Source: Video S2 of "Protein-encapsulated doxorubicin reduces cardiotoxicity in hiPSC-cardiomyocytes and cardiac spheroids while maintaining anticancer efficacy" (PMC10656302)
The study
The authors compare the chemotherapy drug doxorubicin in its standard, unformulated form (UF DOX) with SPEDOX-6, in which several doxorubicin molecules are enclosed, without covalent bonds, in one human serum albumin protein. They test both on human cancer cell lines and on heart cells made from human induced pluripotent stem cells (hiPSCs).

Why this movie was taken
It is part of the functional tests on hiPSC-derived cardiomyocytes in flat (2D) culture. Title cards and labels name the line and treatment: DMSO (vehicle control), DOX or SPEDOX-6. The first part shows ACTN2-GFP cells, in which GFP tags alpha-actinin at the sarcomere Z line; the methods give 100x magnification. A later part, ending the file, shows WTC-GCaMP cells, whose green signal reports calcium (brighter when calcium rises); the methods give 20x. The last clip is labelled SPEDOX-6, 5 µM UF DOX equivalent, 72 hr. The methods state live recording at 15 frames per second for 10 to 20 s per region; playback speed and scale are not given. The clips are separate recordings, not one continuous time course.

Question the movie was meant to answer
How do sarcomere movement and calcium cycling in the cardiomyocytes compare between the DMSO, UF DOX and SPEDOX-6 treatments?

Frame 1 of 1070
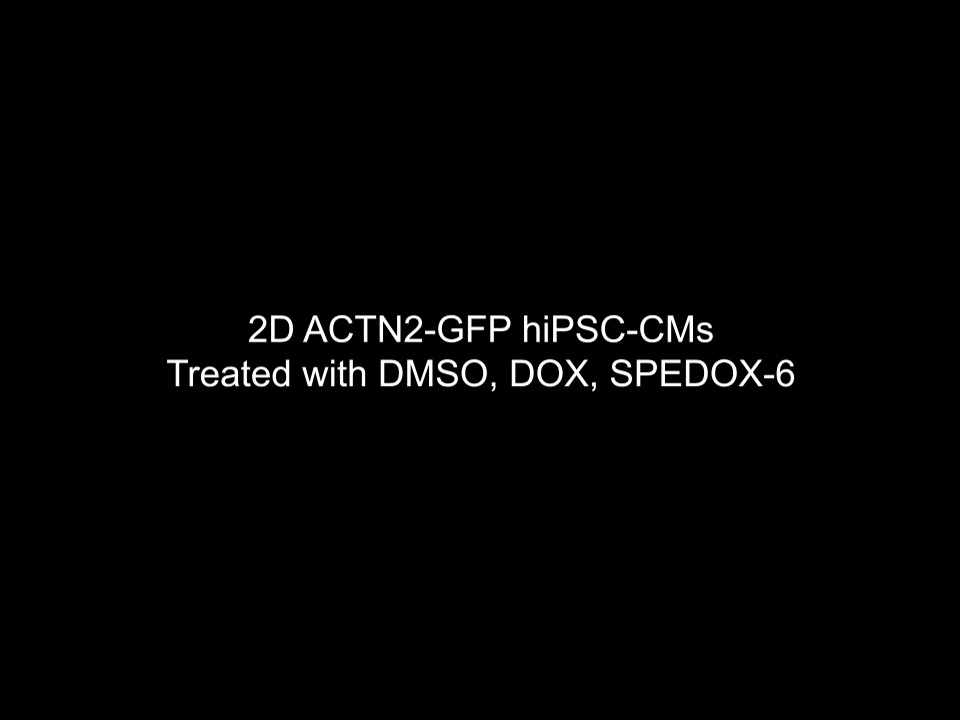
Human cardiomyocytes derived from induced pluripotent stem cells beat spontaneously in culture. Each action potential opens L-type calcium channels, and the entering calcium triggers further release from the sarcoplasmic reticulum through ryanodine receptors. Calcium binds troponin C, freeing actin for myosin, and the sarcomeres shorten; SERCA and the sodium-calcium exchanger then clear the calcium and the cell relaxes. Alpha-actinin crosslinks actin filaments at the Z lines that border each sarcomere, so ACTN2-GFP should show both how well the myofibrils are ordered and how far neighbouring Z lines draw together in a beat.

The experiment asks whether doxorubicin disturbs this machinery, and whether enclosing it in albumin changes the outcome. In other work, doxorubicin poisons topoisomerase IIβ in heart cells, damages mitochondria, raises oxidative stress, disrupts calcium handling and breaks down myofibrils. Albumin packaging could alter how fast the drug enters or is released in the cells, but that is a guess here.

No cells are visible yet: the title card only announces flat ACTN2-GFP cultures given DMSO, DOX or SPEDOX-6, so their contractile state is still unknown. The DMSO cells will set the baseline for sarcomere order and beating.

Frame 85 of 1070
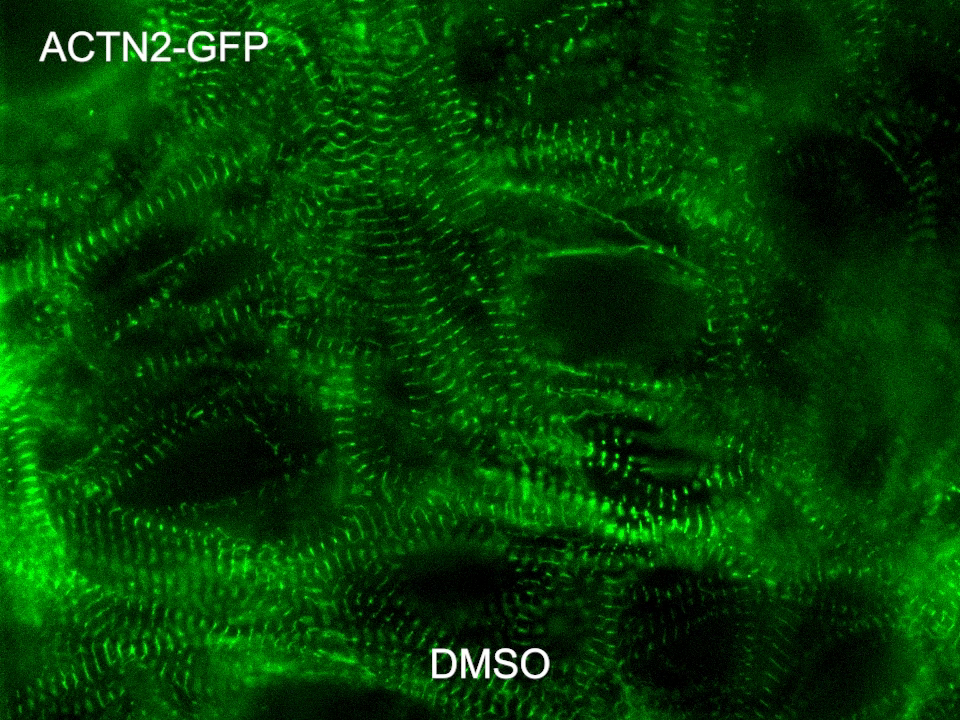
The vehicle-treated cardiomyocytes have built extensive contractile machinery: ACTN2-GFP marks repeated, evenly spaced Z lines along many myofibrils, each gap being one sarcomere. Because sarcomeres in a myofibril are joined end to end, their small shortenings add up, and neighbouring Z lines lying in register suggest that adjacent myofibrils are mechanically coupled, probably through desmin and other linkers.

The myofibrils run in several directions and bend around dark, oval, alpha-actinin-free regions, probably nuclei, though some could be gaps between cells. This mixed alignment is common in flat hiPSC-derived cultures, which lack the directional load that makes adult heart cells rod-shaped. A few thin, continuous ACTN2-GFP strands without striations may be immature fibrils or actin bundles at cell borders; the hazy signal is probably myofibrils out of focus plus unassembled alpha-actinin.

This gives the structural baseline for the drug clips. One moment of the beat cycle cannot show whether, or how far, these sarcomeres shorten.

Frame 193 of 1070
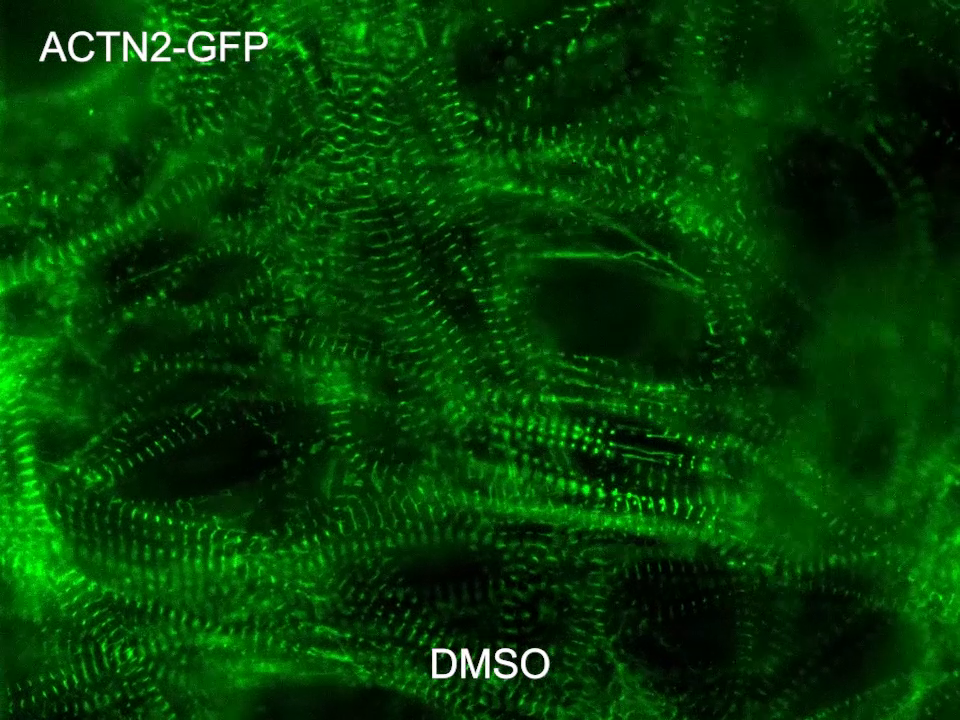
The vehicle-treated cells are beating: their myofibrils contract, release and return to the same arrangement without losing their striations. One full contraction starts near frame 103 and is over by about 137; the cells then rest until a second starts near 175 and is still held at 193. The clearest movement is in the bundle below the large oval region. At rest its Z-line rows bow around a dark gap; during a beat they pull straight and the gap narrows to slits. The bowed state is diastole: it is held through the long pauses, and Z lines in ordered regions lie about 5% closer together in the straight state, as expected when myosin shortens sarcomeres.

Added along each myofibril, that small shortening carries typical points in the field nearly one sarcomere length, and the most mobile about one and a half. Onset takes a few frames while recovery is slower, as in a normal twitch, where activation outpaces calcium removal.

Thin, unstriated ACTN2-GFP strands in the gap straighten too and join striated stretches end to end, so they probably transmit force. That gap is more likely a space between myofibrils than a nucleus.

The two beats displace the field in almost the same pattern, suggesting elastic recoil against fixed attachments. Z lines that leave focus could bias the shortening estimate.

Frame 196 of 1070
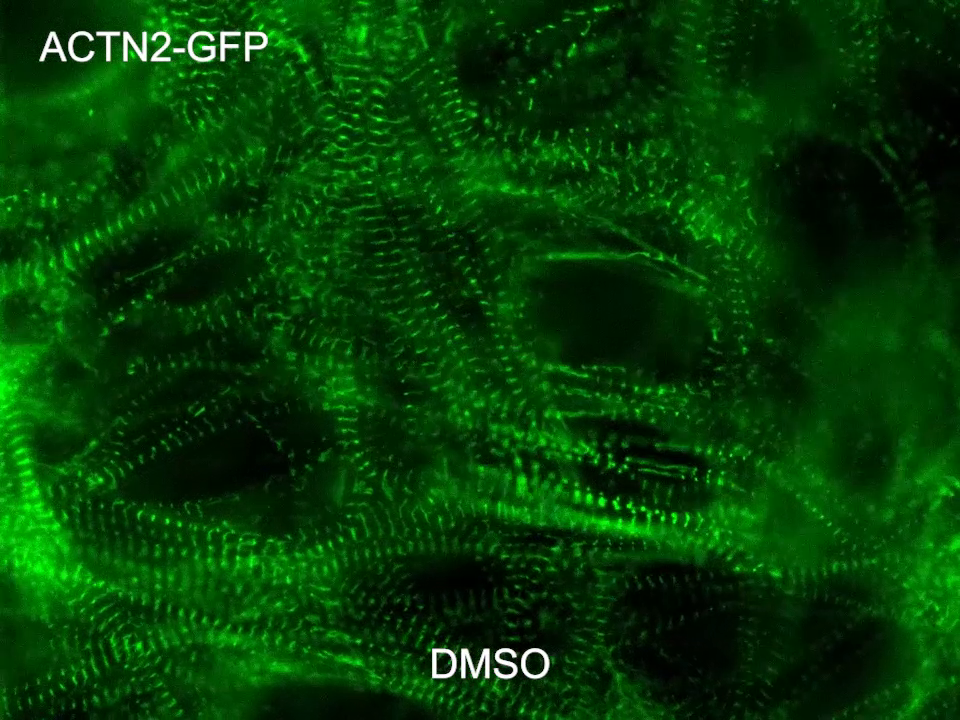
The vehicle-treated myofibrils leave their contracted state and begin to relax. Within two or three frames the bundle below the large oval region swings away from the fibres above it, and the dark gap starts to open from slits into a wider space. This is movement back toward the bowed, open-gap arrangement that the cells held through the long pause between beats, so it marks the fall of tension rather than its rise.

The relaxation is only beginning. The mobile myofibrils still lie well away from their resting places, and Z-line spacing in ordered regions is still about 2 to 4% below its resting value, so many cross-bridges probably remain attached. The unstriated strands in the gap are carried sideways at nearly constant length, which suggests that the striated stretches at their ends tow them. Thickened Z lines along the bundle's lower edge could be sarcomeres still short or rows tilting out of focus.

Myofibrils around the large oval region shift with the bundle, while some on the far side of the field hardly move. Such unevenness is expected if anchorage and myofibril direction differ from place to place, and if neighbours do not release at exactly the same moment.

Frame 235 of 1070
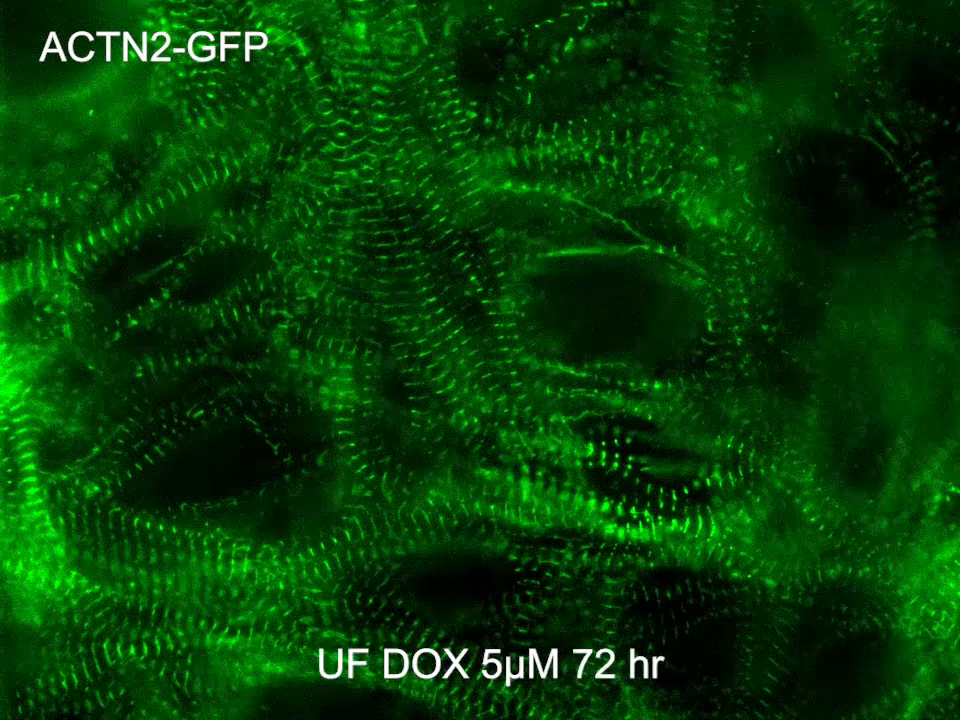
The vehicle-treated cells finish a beat and settle into diastole. The bundle below the large oval region loses its straight, taut shape and bows outward; its crowded Z lines separate into distinct rows, and rows of Z lines come into view in the gap. Most of this movement comes early: the myofibrils are close to their resting places by about frame 207 and then stay almost still. That sequence fits relaxation: as SERCA and the sodium-calcium exchanger lower calcium, myosin releases actin, and titin and stretched neighbours probably restore sarcomere length. The field returns to the same arrangement as before the beat, so the contraction left no lasting stretch.

The label now reads UF DOX, 5 µM, 72 hr, but every myofibril and dark region matches the DMSO field. The label has probably changed before the clip, so these intact striations and this stillness say nothing yet about doxorubicin.

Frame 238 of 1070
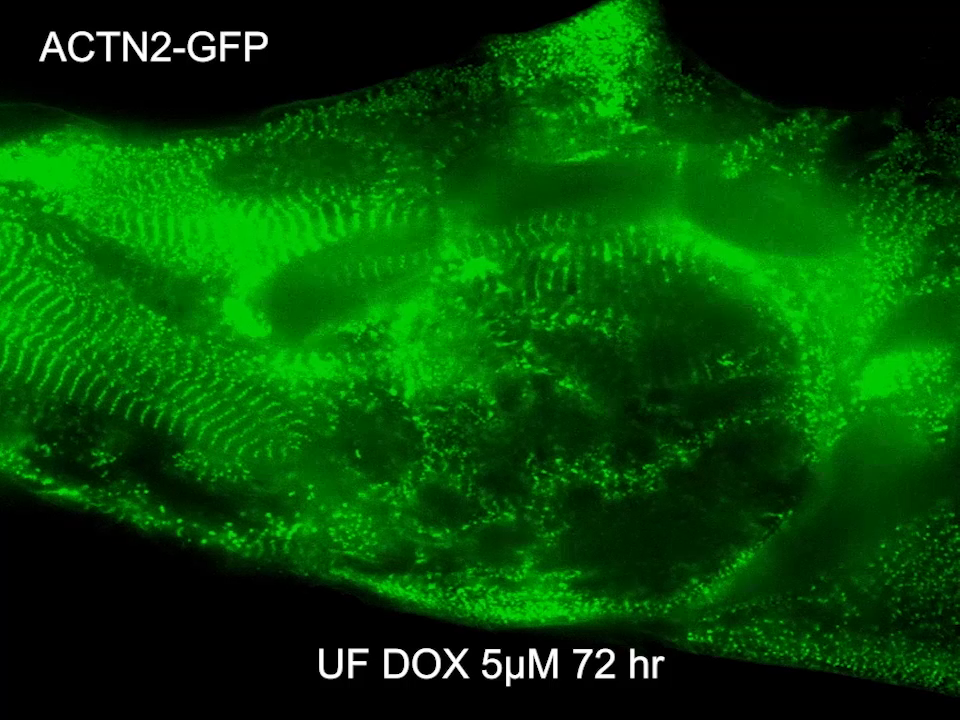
After 72 hours in 5 µM unformulated doxorubicin, these cardiomyocytes keep some organised sarcomeres but have lost, or never built, a continuous myofibril network. This is a new field, confirming that the label changed before the clip. In one broad bundle, ACTN2-GFP still forms long, regular Z-line rows, so many myofibrils there remain in register. Toward the bundle's end and along the cell margin, the rows give way to scattered puncta, and much of the large rounded area beside it has few striations.

The puncta could be Z-disc remnants left as myofibrils break down, as doxorubicin does in other work, or immature Z-bodies, or myofibrils cut obliquely by the focal plane. The cells border bare substrate, unlike the DMSO field, which would fit loss or retraction of neighbours, though uneven plating could do the same.

The sarcomeres show no clear displacement yet, but so brief an interval could fall within diastole, so it cannot show whether beating has stopped.

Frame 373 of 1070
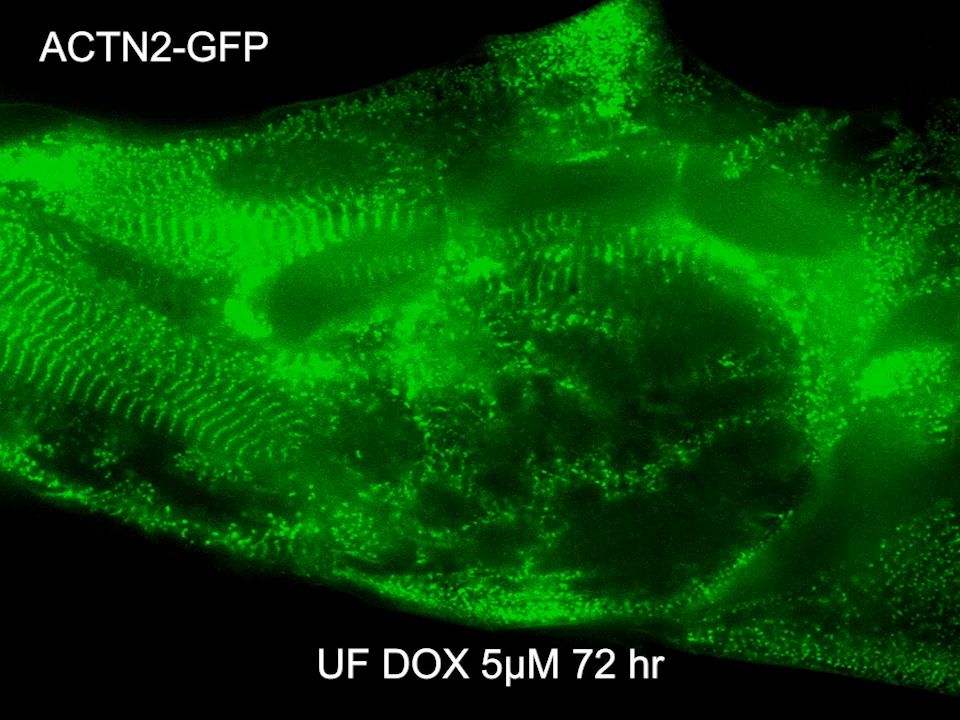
The doxorubicin-treated myofibrils still contract repeatedly, but weakly. The clip opens with the cells sliding back to rest from a contraction already under way. A second contraction starts near frame 275, peaks near 281 and fades by about 299; a third starts near 359, peaks near 367 and is partly released by the end. The last two peaks lie about 86 frames apart and displace the field in nearly the same pattern, so this is a recurring beat and not drift or a stray pull.

Typical points move less than a tenth of a sarcomere length, against nearly a whole one in the vehicle field, and any shortening of the Z-line spacing is too small to separate from measurement error. The largest shifts, up to about half a sarcomere, are in the puncta along one stretch of the cell margin and in the striated strip along the upper edge of the large rounded area. The margin puncta could be pulled passively or belong to fibres that still carry force; the broad bundle, despite its regular rows, moves less.

Excitation and some cross-bridge cycling therefore survive. Weak motion could reflect fewer working sarcomeres, a smaller calcium signal or stiffer attachment, and one field cannot separate these.

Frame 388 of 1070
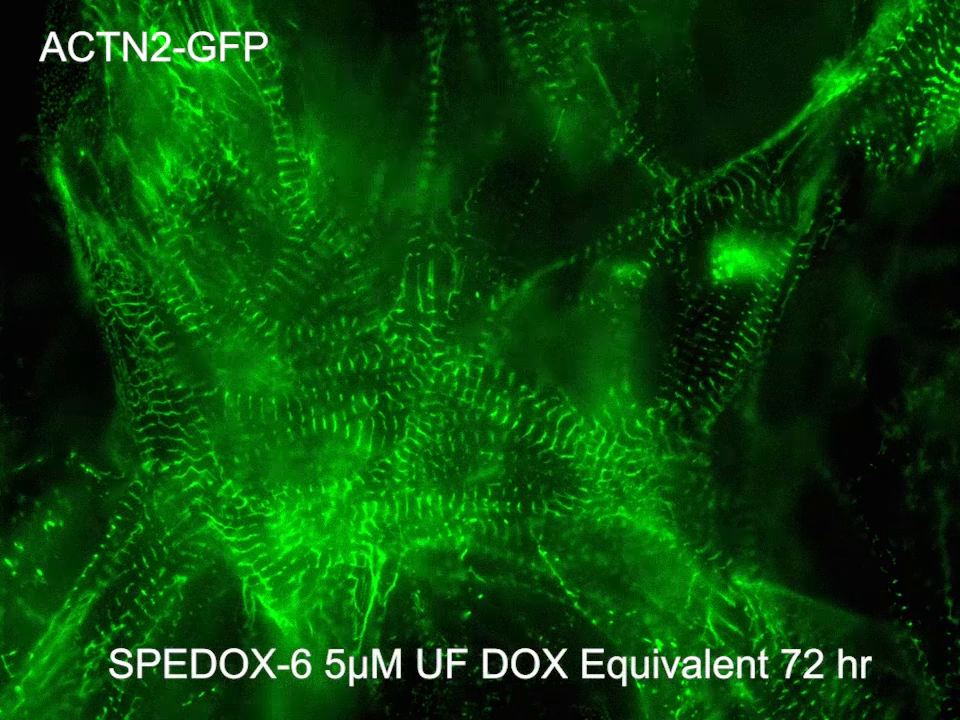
After 72 hours in SPEDOX-6, at a dose matched to 5 µM doxorubicin, these cardiomyocytes keep an extensive network of striated myofibrils. ACTN2-GFP marks periodic Z lines along myofibrils that cross the cell body in several directions and extend into its arms, closer to the DMSO cells than to the unformulated-doxorubicin field, where puncta replaced much of the pattern. Sarcomeres linked end to end over such distances could carry force across the cell.

The network is not flawless: some Z lines are wavy or branched, puncta persist near some edges, and dark gaps separate cells. These could reflect mild damage or ordinary immaturity. Albumin may slow doxorubicin's release or uptake and so spare the myofibrils, but that is a guess, and one field per treatment could differ by plating or focal plane.

Before the clip changed, the doxorubicin-treated myofibrils slid back to rest from their last small contraction, so their relaxation also survives. One moment cannot show whether the SPEDOX-6 cells beat.

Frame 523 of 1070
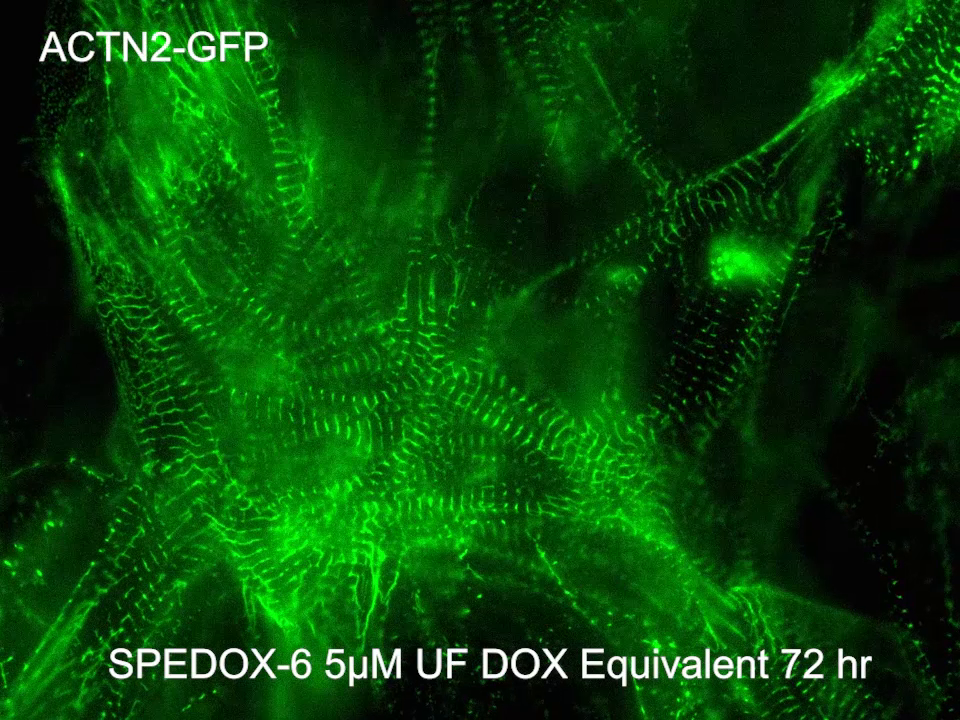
The SPEDOX-6-treated cardiomyocytes are beating, and their myofibrils carry force across much of the cell body. When the clip opens the cells are still settling from an earlier beat. A contraction starts near frame 433, is strongest near 440 to 445 and is over by about 475; the cells rest, then contract again from about 511 and are close to fully drawn in at the end. The two onsets lie about 78 frames apart, close to the 72 between vehicle beats, if the clips play at the same speed.

The junction where thin striated strands meet the arm, and the lower end of that arm, are drawn furthest toward the cell body. In ordered regions ACTN2-GFP Z lines lie about 3% closer together in the drawn-in state, as expected if myosin is shortening the sarcomeres, though blur and tilt could contribute. The myofibrils along the opposite margin move inward less, probably because adhesions hold them.

The striations survive each beat. Typical points move about a third of a sarcomere length, less than in the vehicle field but several times more than under unformulated doxorubicin, so the continuous myofibrils probably transmit force better. Field geometry and anchorage could also contribute to these differences.

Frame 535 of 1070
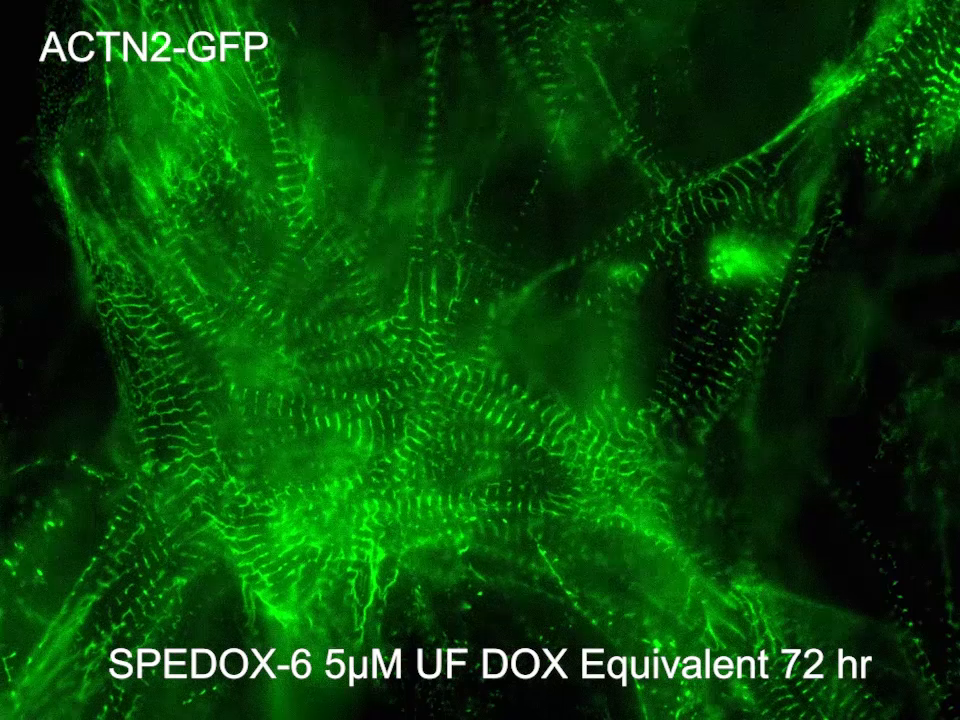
The SPEDOX-6-treated cardiomyocytes hold their contraction for part of this interval and then begin to relax; no new beat starts. At first the myofibrils stay close to their most drawn-in positions, so the near-stillness is sustained systole, not rest. Later the oblique bundle, the arm and its junction slide back toward their resting places, by about a third of the typical displacement by the end. Z lines in ordered regions still lie about 3% closer together than at rest, so much of the sarcomere shortening has yet to be undone.

This slow release fits gradual removal of calcium by SERCA and the sodium-calcium exchanger and detachment of myosin, with titin and stretched neighbours probably pulling the sarcomeres back. The previous beat also released much more slowly than it developed, so nothing here marks this relaxation as abnormal.

The end of the oblique bundle nearest the arm moves more than the long transverse myofibril below it, probably because that end is more compliant while the transverse fibres are held by adhesions. The ACTN2-GFP Z lines stay continuous throughout, so the sarcomeres remain in series as the load falls.

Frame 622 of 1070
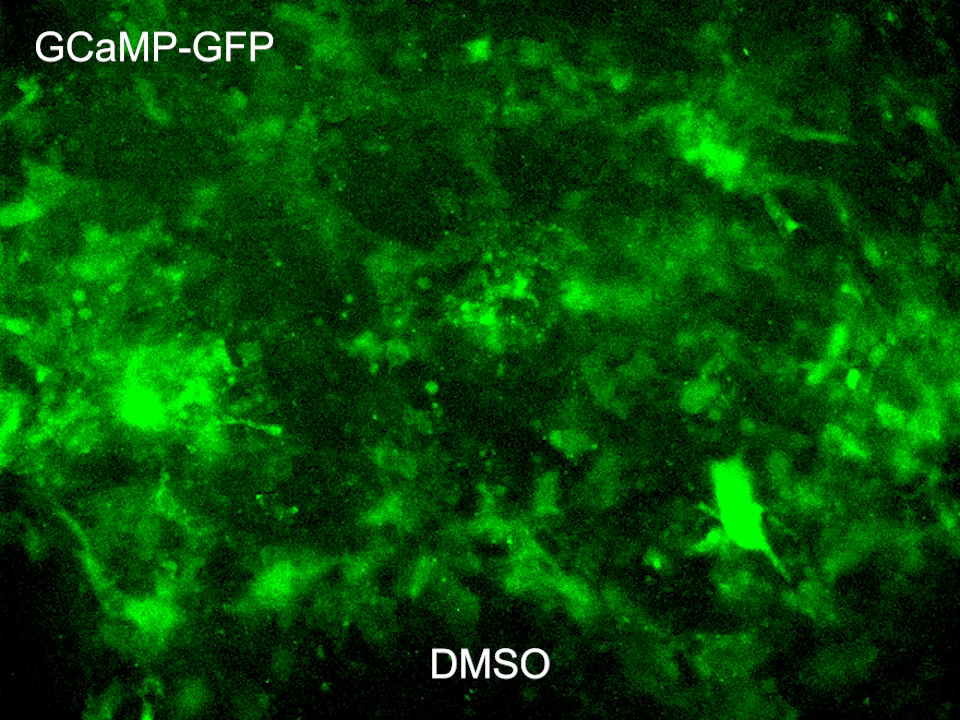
The experiment now turns from the sarcomeres to the calcium that triggers them, starting with vehicle-treated cardiomyocytes. In GCaMP, calcium-bound calmodulin wraps a peptide and makes the attached GFP brighter, so a beat should appear as a rise in signal when the sarcoplasmic reticulum releases calcium and a fall as it is cleared. If gap junctions couple these cells well, much of the sheet should brighten almost together.

At this moment GCaMP is dim or moderate across most of the culture, with brighter patches and two very bright spots, one an angular cell with tapering processes. That cell may hold high calcium because it is damaged, or may be thicker or express more reporter; it could also be a non-myocyte. One moment cannot separate these from a transient, nor diastole from systole.

The SPEDOX-6 sarcomere clip ended with its cells only partly relaxed from their last contraction, so the end of that beat is not seen.

